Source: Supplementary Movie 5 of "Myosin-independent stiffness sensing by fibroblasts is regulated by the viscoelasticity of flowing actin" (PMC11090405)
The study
The authors grow NIH 3T3 mouse fibroblasts on fibronectin-coated silicone gels of five stiffnesses, measure traction and F-actin flow, and test what myosin-II, Arp2/3, formin and actin polymerization contribute, using inhibitors and a computational clutch model.

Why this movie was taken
It is the actin-flow recording for cells given 20 µM blebbistatin (myosin-II inhibitor) plus 1 µM latrunculin A (binds actin monomers and blocks polymerization). Five panels, left to right, show different cells on gels of 0.6, 1.3, 2.6, 6 and 12.7 kPa (labelled). Grey is SNAP-tagged actin, sparsely labelled with SiR-647 and imaged by spinning-disk confocal with a 100x objective. Coloured vectors overlaid on the cells are computed flow; colour gives speed, from blue (0) to dark red (0.75 µm/min). For this treatment flow was computed by particle image velocimetry. According to the methods, frames are 6 s apart for 3 min, filmed about 1 h after plating and 30 min after drug addition. No clock is printed; scale bar length is not stated for the movie (10 µm in the matching figure).

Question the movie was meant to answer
With myosin-II and actin polymerization both inhibited, is there actin flow, where and how fast, and does it differ with gel stiffness?

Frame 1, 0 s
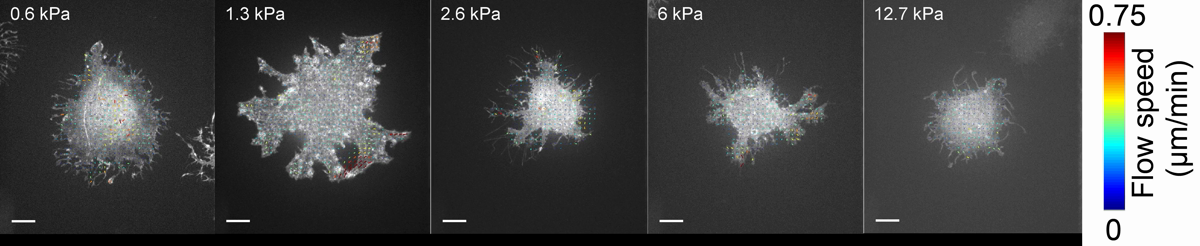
In these fibroblasts, actin filaments normally grow against the membrane at the cell edge while myosin-II pulls the network inward, and together these drive retrograde flow. Integrins bound to fibronectin act as the clutch: they grip the flowing actin, slow it and pass force to the gel, whose stiffness affects how long the bonds hold. Here blebbistatin blocks myosin-II pulling and latrunculin A sequesters the monomers needed for edge growth, so the movie asks whether any flow remains and whether stiffness still matters.

About 30 min into treatment, the cells look like fibroblasts that have lost edge support. Most have a compact, actin-bright body fringed with thin, often curved or branched processes, probably retraction fibres or leftover protrusions, and lack a broad smooth lamellipodium. The 1.3 kPa cell is more spread but deeply lobed, so spreading does not simply follow stiffness in these single cells. The 0.6 kPa cell keeps one long actin bundle, showing that some filament structures survive. Its flow vectors are mostly slow and lack a consistent inward direction; the isolated fast ones over the thick body may be tracking noise. Fast vectors cluster in a few peripheral lobes at 1.3 kPa, perhaps local retraction, which later frames can test.

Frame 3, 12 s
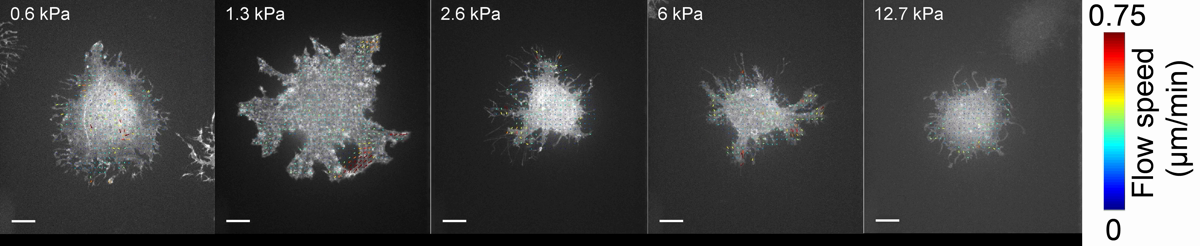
The 1.3 kPa fibroblast draws in part of its edge while the other treated cells stay almost static. A curved, actin-rich rim closes its lower lobe around an actin-poor gap, slung between two anchored tips, and the rim's outer edge moves inward about 0.35 µm over 12 s (taking the scale bar as 10 µm). That is near 1.7 µm/min, beyond the top of the speed scale, so the fast vectors there report real retraction and their colour understates it. Adhesions under the rim have probably let go, and tension in the membrane, cortex or rim pulls it in; residual myosin could also contribute.

Elsewhere no panel develops a coherent flow running from edge to centre, which fits a network short of both its drives. In the 6 kPa cell the fast vectors stay in the peripheral lobes while its body remains slow, but the field at 6 s simply repeats that at 0 s and the next probably shares images with it, so this recurrence is weak evidence. In the 0.6 kPa body, fast vectors are scattered and shift position, as tracking noise would. The 12.7 kPa cell stays mostly slow, so these cells show no orderly trend with stiffness.

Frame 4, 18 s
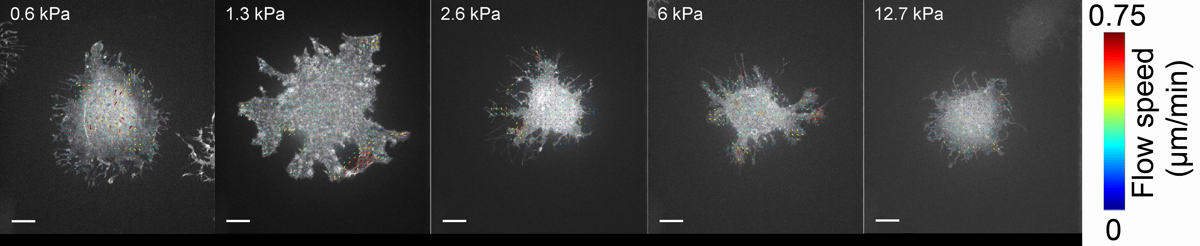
The 1.3 kPa fibroblast keeps retracting the rim of its lower lobe, now about 0.5 µm inward since the start, while the other cells hold their outlines and show no organised edge-to-centre flow. Fast vectors also cover the actin-poor gap behind the rim, probably because the velocimetry windows there include the moving rim. The rim's ends stay anchored while its middle gives way, as a tense edge would if adhesions along it failed; what supplies the tension cannot be read here.

In the 0.6 kPa cell, more fast vectors appear over the thick body, but they point in different directions beside slow neighbours. A connected actin network under tension should carry adjacent regions together, so this scatter looks more like tracking error than renewed contraction. The long bundle keeps its position and curve, with mostly slow vectors along it. Latrunculin-bound monomers also carry the actin label, so diffusing monomers and short filaments may make the body's texture flicker, and the velocimetry would read that as motion.

The peripheral lobes of the 6 kPa cell stay fast without visibly shortening. The 12.7 kPa cell remains mostly slow, so speed still does not follow stiffness in these cells.

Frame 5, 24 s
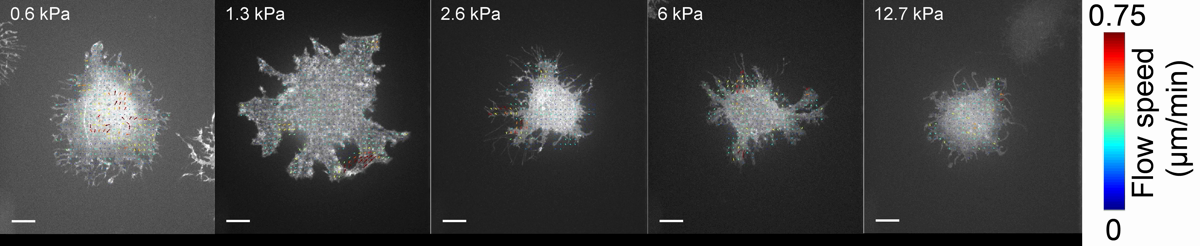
The 1.3 kPa fibroblast goes on withdrawing its lower rim, now about 0.6 µm from its starting line, so local retraction continues even though no cell builds edge-to-centre flow. In the 0.6 kPa cell, fast vectors multiply over the thick body and now form small patches of similar direction, but the patches disagree with one another and the actin bundle beside them neither shifts nor bends. Contraction of a connected network should have disturbed that bundle, so tracking error remains likelier. The cell and its empty surroundings brightened together, so this is not actin assembly, and the change may itself have upset the velocimetry.

In the 6 kPa cell, fast vectors fade in the lower lobe and the opposite process tips and appear along the upper edge, so movement there is not sustained in one lobe. In the 2.6 kPa cell, a side process and the lobe beside it read faster. The lobe has crept roughly 0.1 µm since the start, partly toward the body, so a little of that signal is probably real, while the thin side process is no shorter and may only be wavering. The 12.7 kPa cell stays slow.

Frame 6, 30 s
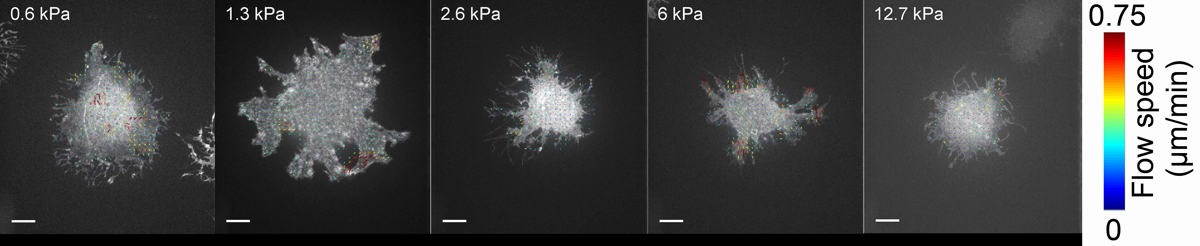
The fibroblasts remain without organised retrograde flow, and the 0.6 kPa cell supports the view that its fast body vectors were not contraction. Most of the earlier patches have vanished, a new small cluster with conflicting directions has appeared near the upper end of the bundle, and the bundle and marginal processes hold their shape. Cell and background dimmed together, so this is not actin disassembly, and the brightness swing may have fed the tracking errors.

The 1.3 kPa lower rim is the clear exception. Its edge has now withdrawn about 0.8 µm in 30 s, a steady retraction near 1.7 µm/min that the speed scale cannot show. So an edge can still be pulled in quickly with both main drives suppressed, probably by tension left in the membrane and cortex acting where adhesion has failed, or by myosin that escaped the drug.

In the 6 kPa cell, fast vectors return to the lower lobe and appear in the side processes, so last frame's fading was only a pause in the signal. The 2.6 kPa side process is slow again and no shorter, which argues against sustained retraction there. The 12.7 kPa cell stays mostly slow.

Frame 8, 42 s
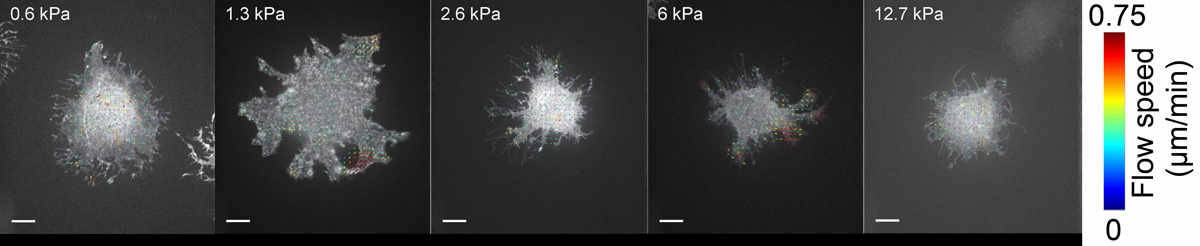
The 6 kPa fibroblast shows a small real slip of actin in its periphery. In its lower side lobe, vectors speed up into a patch that shares one direction along the lobe and grades into slower neighbours, and the lobe's actin texture moves about 0.2 µm toward the body between 36 and 42 s. The bottom lobe, which was fast just before, shifts a similar distance toward the body and then reads slower, while the body itself stays put, so this is not whole-cell drift. Connected actin relaxing together would do this; the scattered body vectors of the 0.6 kPa cell, now mostly gone, did not. Each lobe probably yields when a few adhesions or crosslinks release and stored tension relaxes, though residual myosin activity remains possible. The slip is too small to change the lobes' outlines.

The 1.3 kPa lower rim keeps retracting far further, about 1.2 µm inward by 42 s, and its initially bowed-out edge is flattening between its anchored ends. The 2.6 and 12.7 kPa cells stay mostly slow, so stiffness still does not order the speeds.

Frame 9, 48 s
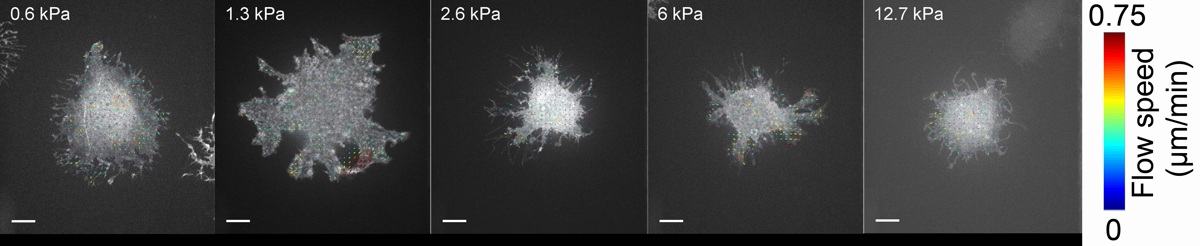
The burst of actin movement in the 6 kPa fibroblast's lower side lobe is dying down. Most of its vectors fall from near the top of the scale to middle speeds within 6 s, yet many still run along the lobe, and the lobe's actin stays about 0.2 µm nearer the body than at 36 s, as a connected patch would if it slid briefly and then settled. A passive release would behave this way: once a few bonds or crosslinks give, local tension drops, and with myosin and polymerization suppressed, little remains to sustain the flow.

The neighbouring side processes and an opposite process tip slow too. Because this cell and its background also brightened together, an imaging change may contribute to the lower speeds.

The 1.3 kPa lower rim does not settle. Its fast patch keeps its extent and its edge has now withdrawn about 1.4 µm, leaving faint labelled material outside the rim where the cell had been, as a detaching edge often does. The 2.6 and 12.7 kPa cells stay mostly slow. Stiffness still does not order the speeds.

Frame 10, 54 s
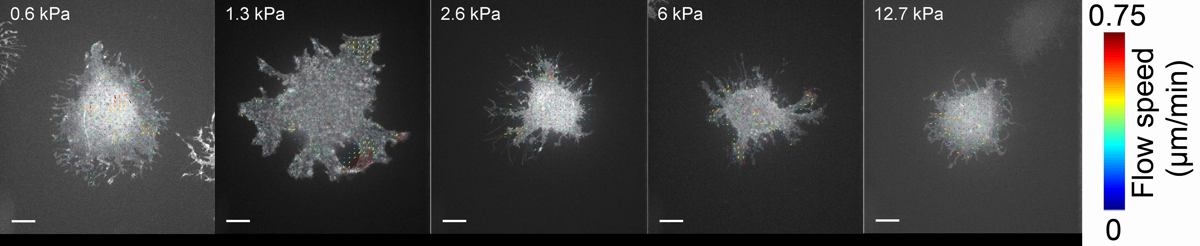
The 0.6 kPa fibroblast still shows no contraction or retrograde flow, although its body vectors speed up again. The fastest sit over the same upper part of the thick body as 6 s ago, but their directions still conflict, while the nearby actin bundle keeps its position and curve. Pulling through a connected network should have moved both together. Diffusing labelled monomers and out-of-focus filaments in this thick region probably give the velocimetry poor texture to follow, and the brightening shared with the background may add error. A small patch of moderate speed near one margin is smoother, but needs to persist before it counts as local actin movement.

In the 6 kPa cell, the lower side lobe goes quieter still, consistent with a brief passive release that is not renewed. The 1.3 kPa lower rim, by contrast, keeps moving, with its edge now about 1.7 µm inward in 54 s. A retraction this steady needs tension that lasts, from the membrane and cortex or from residual myosin, and not just one failed bond. The 2.6 and 12.7 kPa cells remain mostly slow, so stiffness still does not order the speeds.

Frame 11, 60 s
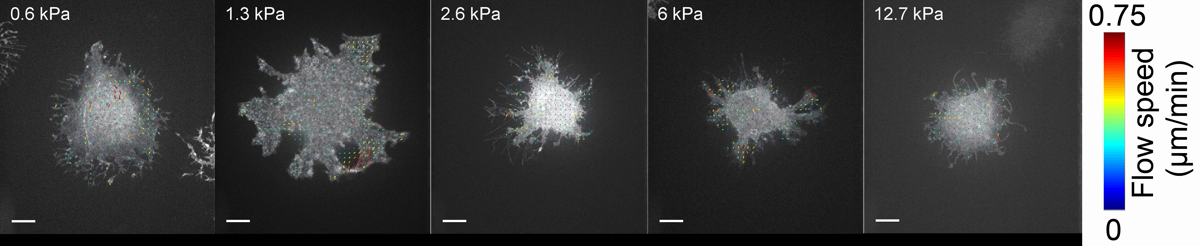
The 0.6 kPa fibroblast still shows no contraction or retrograde flow, and its fast signal over the thick body has shrunk to a small cluster that overlaps the earlier site. Those few vectors now lie roughly along one axis, so a small piece of actin sliding there is a little more plausible than before. However, they drop abruptly to slow neighbours, whereas a crosslinked network would probably drag its surroundings along, and the nearby bundle keeps its position and curve. A poorly tracked, thick region therefore remains the likelier cause. The cell and background dimmed together, so actin loss is not implied.

The marginal patch did not persist intact: it slows and gives way to scattered moderate vectors along the same margin, while the processes there hold their shape. At most this is weak, passive yielding of thin cortex.

The 1.3 kPa cell retracts its lower rim to about 2 µm from its starting line, and the bowed-out edge has become nearly straight between its anchored ends, as a tense edge would. The 12.7 kPa cell stays mostly slow, so stiffness still does not order the speeds.

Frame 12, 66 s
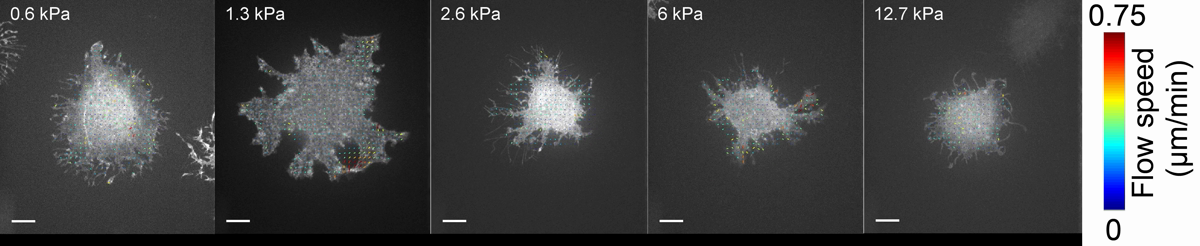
The 0.6 kPa fibroblast's upper-body actin goes quiet: the cluster of aligned fast vectors is gone within 6 s, leaving slow or moderate ones, and the nearby bundle has neither shifted nor bent. This weakens the case for a sliding piece of actin there, although a very brief slip cannot be excluded. Two fast vectors remain lower in the body, close to where two moderately fast ones lay before, too few to indicate flow. The side margin also slows while its processes hold, so any cortical yielding there was short-lived.

This quieting came as cell and background brightened together, so my earlier suggestion that brightening feeds tracking errors does not hold consistently.

The 1.3 kPa lower rim is still the one edge that clearly moves: it has withdrawn about 2.2 µm in 66 s, nearly 2 µm/min, though it gained only about 0.2 µm over the last interval. A 6 kPa side process carries fast vectors without clearly shortening. The 2.6 and 12.7 kPa cells remain mostly slow.

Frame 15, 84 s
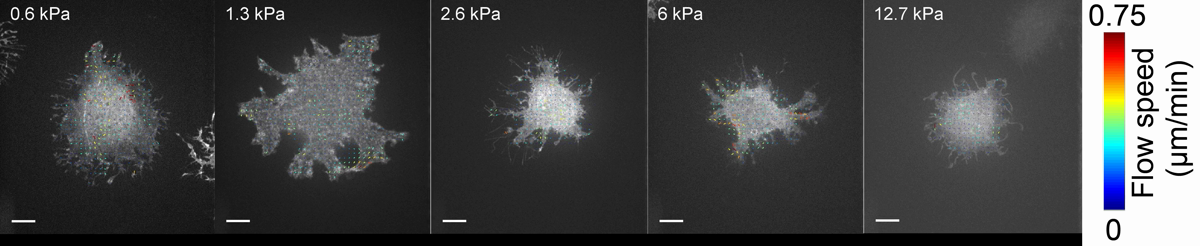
The 1.3 kPa fibroblast's lower rim is coming to rest. After withdrawing about 2.2 µm by 66 s, its edge gains only another 0.2 µm by 84 s, and its vectors slow while still grading into slower neighbours. The rim now curves slightly inward between its anchored ends, so it has probably reached a balance between the tension pulling it in and the rim's own tension and remaining adhesions; in other cells, such balance sets the curvature of edge arcs [PMC8391736].

The 12.7 kPa cell, slow by its vectors, begins to pull back its longest curved process, whose tip moves about 1 µm toward the body at 78-84 s. The velocimetry does not sample this thin process.

The 0.6 kPa body behaves differently. Fast vectors reappear at the upper site and by 78 s many share an axis, but at 84 s they vanish there and others appear several micrometres away on the flank, along another axis. No patch could have travelled so far, and the bundle stays put, so tracking error is likelier than separate slips.

In the 6 kPa cell, the side lobe's actin has drifted back close to its place before the 42 s slip, so that slip was largely elastic. The 2.6 kPa cell stays mostly slow.

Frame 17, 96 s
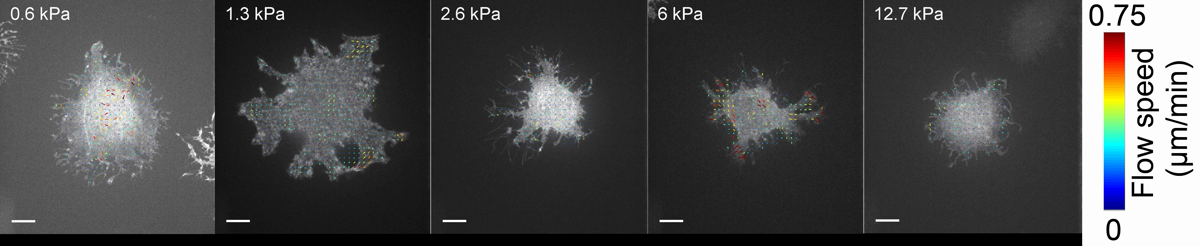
Fast vectors build up again in the 6 kPa fibroblast over 12 s, in its lower lobe, its side processes and the tips of the opposite process, while much of the body stays slow. The lobes themselves shift by no more than about 0.1 µm, so top-scale flow was not sustained there. Different adhesions may yield in turn, or residual myosin may reload them, but the label has also faded in the thin lobes, which makes tracking noisier, and a small fast patch on the body could be error too.

In the 1.3 kPa cell, the lower rim has stopped: its edge gains nothing measurable over these 12 s although a few fast vectors remain on it. An upper lobe gains moderate vectors sharing a direction, but since 66 s body and lobe have shifted together by more than 0.1 µm, so movement of the whole cell may explain them better than local yielding.

The 0.6 kPa body fills with fast, conflicting vectors while its bundle stays put, so contraction remains unlikely. Its background brightened strongly too, so this is not actin assembly. In the 12.7 kPa cell the long process pauses with its tip curled toward the body, and the 2.6 kPa cell stays mostly slow.

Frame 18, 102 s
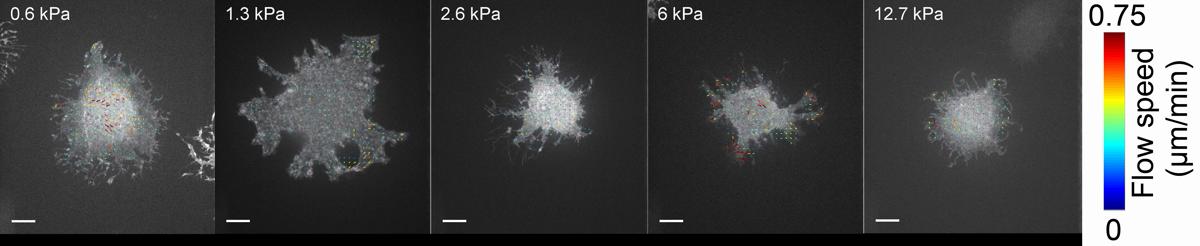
The 0.6 kPa fibroblast's body actin gives a somewhat better case for local movement. Fast vectors persist at the same mid-body site as 6 s ago, and several now share a diagonal axis, as a small connected piece sliding together would. But a row above it runs along a different axis, both border slow neighbours, and the nearby bundle holds its position and curve, so whole-cell contraction remains unlikely and tracking error possible. Cell and background dimmed together, so actin has not been lost.

In the 6 kPa cell, a few fast vectors remain at the body patch seen 6 s ago, and the bottom lobe gains more. The lobe's texture has barely shifted, and its fast vectors do not share one direction, so these vectors describe at most tiny jostling of a thin, faded lobe and not a retraction.

The 1.3 kPa lobes slow, and the lower rim holds its new position. The 12.7 kPa cell's long process stays curled and no shorter than before, the 2.6 kPa cell stays mostly slow, and no cell organises edge-to-centre flow.

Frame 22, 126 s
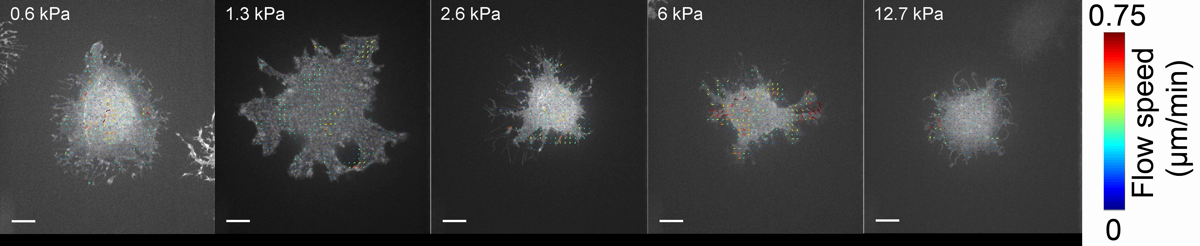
The 12.7 kPa fibroblast resumes pulling in its longest curved process: the tip, still for about 20 s, starts back again by 120 s and lies about 3 µm nearer the body at 126 s than before 78 s. Stalled polymerization can no longer extend such a process, so membrane tension or loss of its filaments could draw it in; neighbouring processes hold, so this is local.

In the 6 kPa cell the site of fast vectors moves. Its bottom lobe slows after 102 s, the fast vectors pass to the lobe's base at 114 s, and by 120-126 s the side processes hold a fast patch, roughly aligned along them and grading into slower actin near the body, while the opposite process tips speed up. The bottom lobe eases about 0.2 µm outward, undoing its earlier slip, and the side process shifts by a similar amount before partly returning. These are small, reversible adjustments, not retraction, and some of the fast signal is probably noise.

In the 1.3 kPa cell, a few fast vectors return along the lower rim, but its edge moves only about 0.2 µm. The 0.6 kPa mid-body cluster breaks up by 108 s and scattered fast vectors return at 126 s beside an unmoved bundle, favouring tracking error. The 2.6 kPa lower margin gains some moderate vectors. No cell organises edge-to-centre flow.

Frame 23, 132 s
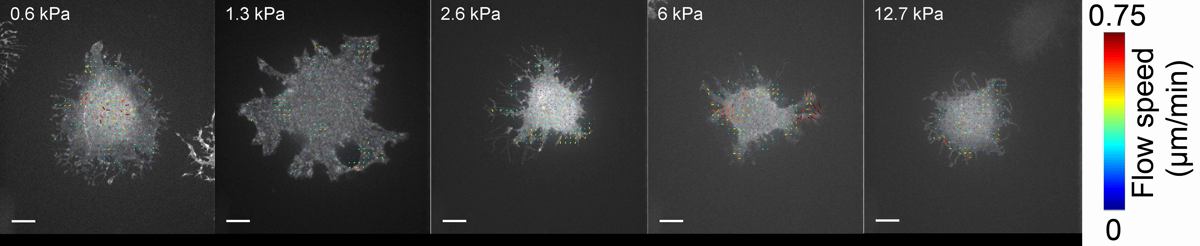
The 0.6 kPa fibroblast still organises no contraction, but one small site now looks more like real actin movement. Beside the upper end of the long bundle, two fast vectors have grown to a cluster of about four, most along a similar diagonal, as a connected patch of cortex yielding would give. Elsewhere over the thick body fast vectors still conflict and change place, and the marginal pair vanishes, so tracking error probably dominates there. The bundle's stillness excludes sustained flow beside it, but not a brief slip.

In the 6 kPa cell, the side-process patch stays fast and reaches the adjoining body edge, and the opposite tips stay fast while other lobes slow. Tension may relax locally, with residual myosin possible, though neighbouring vector fields probably share images, so a patch lasting 6 s is weak evidence of sustained movement. The 1.3 kPa rim holds its position.

The 12.7 kPa cell draws its long curved process in a little further, even though its body vectors stay mostly slow, and the 2.6 kPa cell is quiet. Stiffness still does not order the speeds.

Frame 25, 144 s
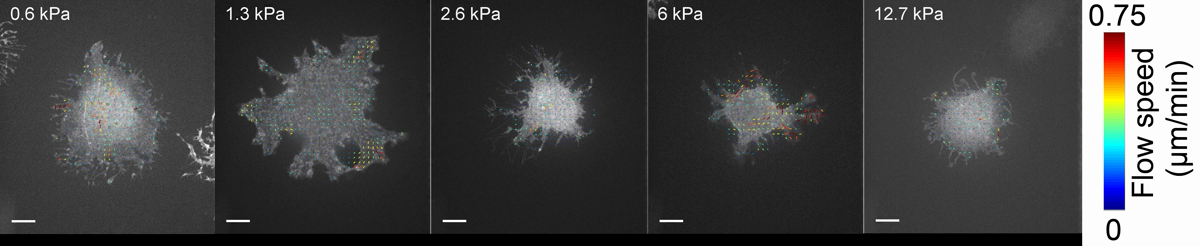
Fast actin signal in the 6 kPa fibroblast now reaches from the periphery into the body. The side processes go quiet, but the upper edge lights up with fast vectors by 138 s and keeps them at 144 s. Meanwhile the base of the opposite process speeds up, and roughly aligned moderate to fast vectors extend from it into the adjoining body. A crosslinked network could pass a local release inward like this, perhaps as adhesions in that process give way; residual myosin could do the same. However, the process keeps its length, and its actin moves by less than 0.1 µm, so any flow is brief, and noise from the fading label could contribute. The body's lower side stays slow.

The 1.3 kPa lower lobe builds a broad, graded patch with a largely shared direction, and the upper lobe speeds up too, but the lower rim's edge holds within about 0.1 µm, so nothing like the first minute's retraction resumes.

In the 0.6 kPa cell, the cluster beside the bundle spreads over the body, then breaks up, weakening the case for a real slip. The 12.7 kPa cell's long process holds its partly withdrawn length, and the 2.6 kPa margin quiets, so speeds still do not follow stiffness.

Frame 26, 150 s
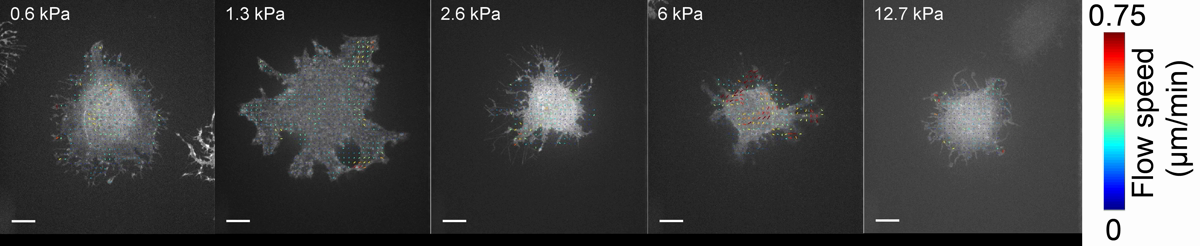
The 6 kPa fibroblast carries its fast actin signal further into the body: fast vectors now form a patch across mid-body, the upper edge and its processes stay fast, and the opposite process tips do too. Connected actin could relay local releases inward this way, with residual myosin possible. But the body's texture does not shift measurably over these 6 s, and fast vectors have become commoner in this cell as its actin label has dimmed, so poorer tracking may explain part of the spread. The lower lobe stays slow, which argues against whole-cell drift, and no process clearly shortens.

The 1.3 kPa lower lobe slows within 6 s, keeping a few fast vectors at its rim, which holds its place, while its upper lobe stays moderate.

In the 0.6 kPa cell, fast mid-body vectors largely disappear and a fast marginal process quiets without retracting. A small moderate patch beside the bundle shares a diagonal and grades into slower neighbours, so a brief slip is plausible but needs to persist. The 12.7 kPa cell's long process has faded toward its tip and ends a little closer to the body, while the 2.6 kPa cell stays mostly slow.

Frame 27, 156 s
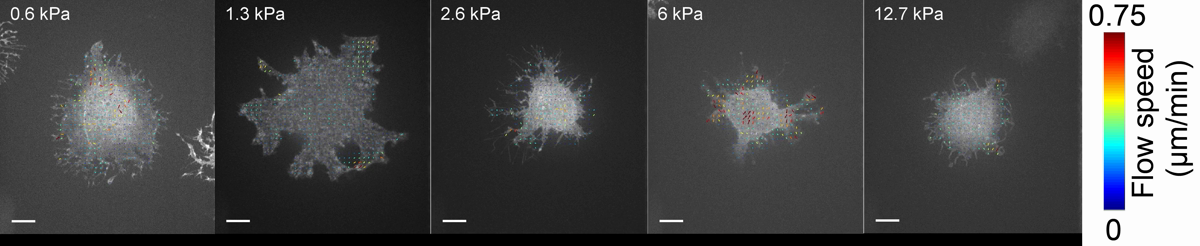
The 0.6 kPa fibroblast does not sustain the possible slip beside its bundle. The upper part of the diagonal patch slows within 6 s, and the moderate vectors just below it run along a different axis, so one connected piece of actin yielding there now looks less likely. Fast, conflicting vectors return over the upper body beside slow neighbours, as cell and background brighten together, so this favours tracking error over contraction or actin assembly. One thin marginal process reads faster and another slower, yet both keep their length, so they are probably wavering independently.

The 12.7 kPa cell has almost finished retracting its long process: the tip draws in about another 1 µm, to roughly 5 µm nearer the body than before it began to withdraw, leaving a short stub. The neighbouring curled processes remain.

In the 6 kPa cell, fast vectors persist low in mid-body and near the base of the opposite process and reappear along the side processes, while the tips slow and the lower lobe stays slow. That uneven pattern fits local yielding or tracking noise better than uniform whole-cell drift. The 1.3 kPa rim holds its place. The 2.6 kPa cell remains mostly slow, and no cell organises edge-to-centre flow.

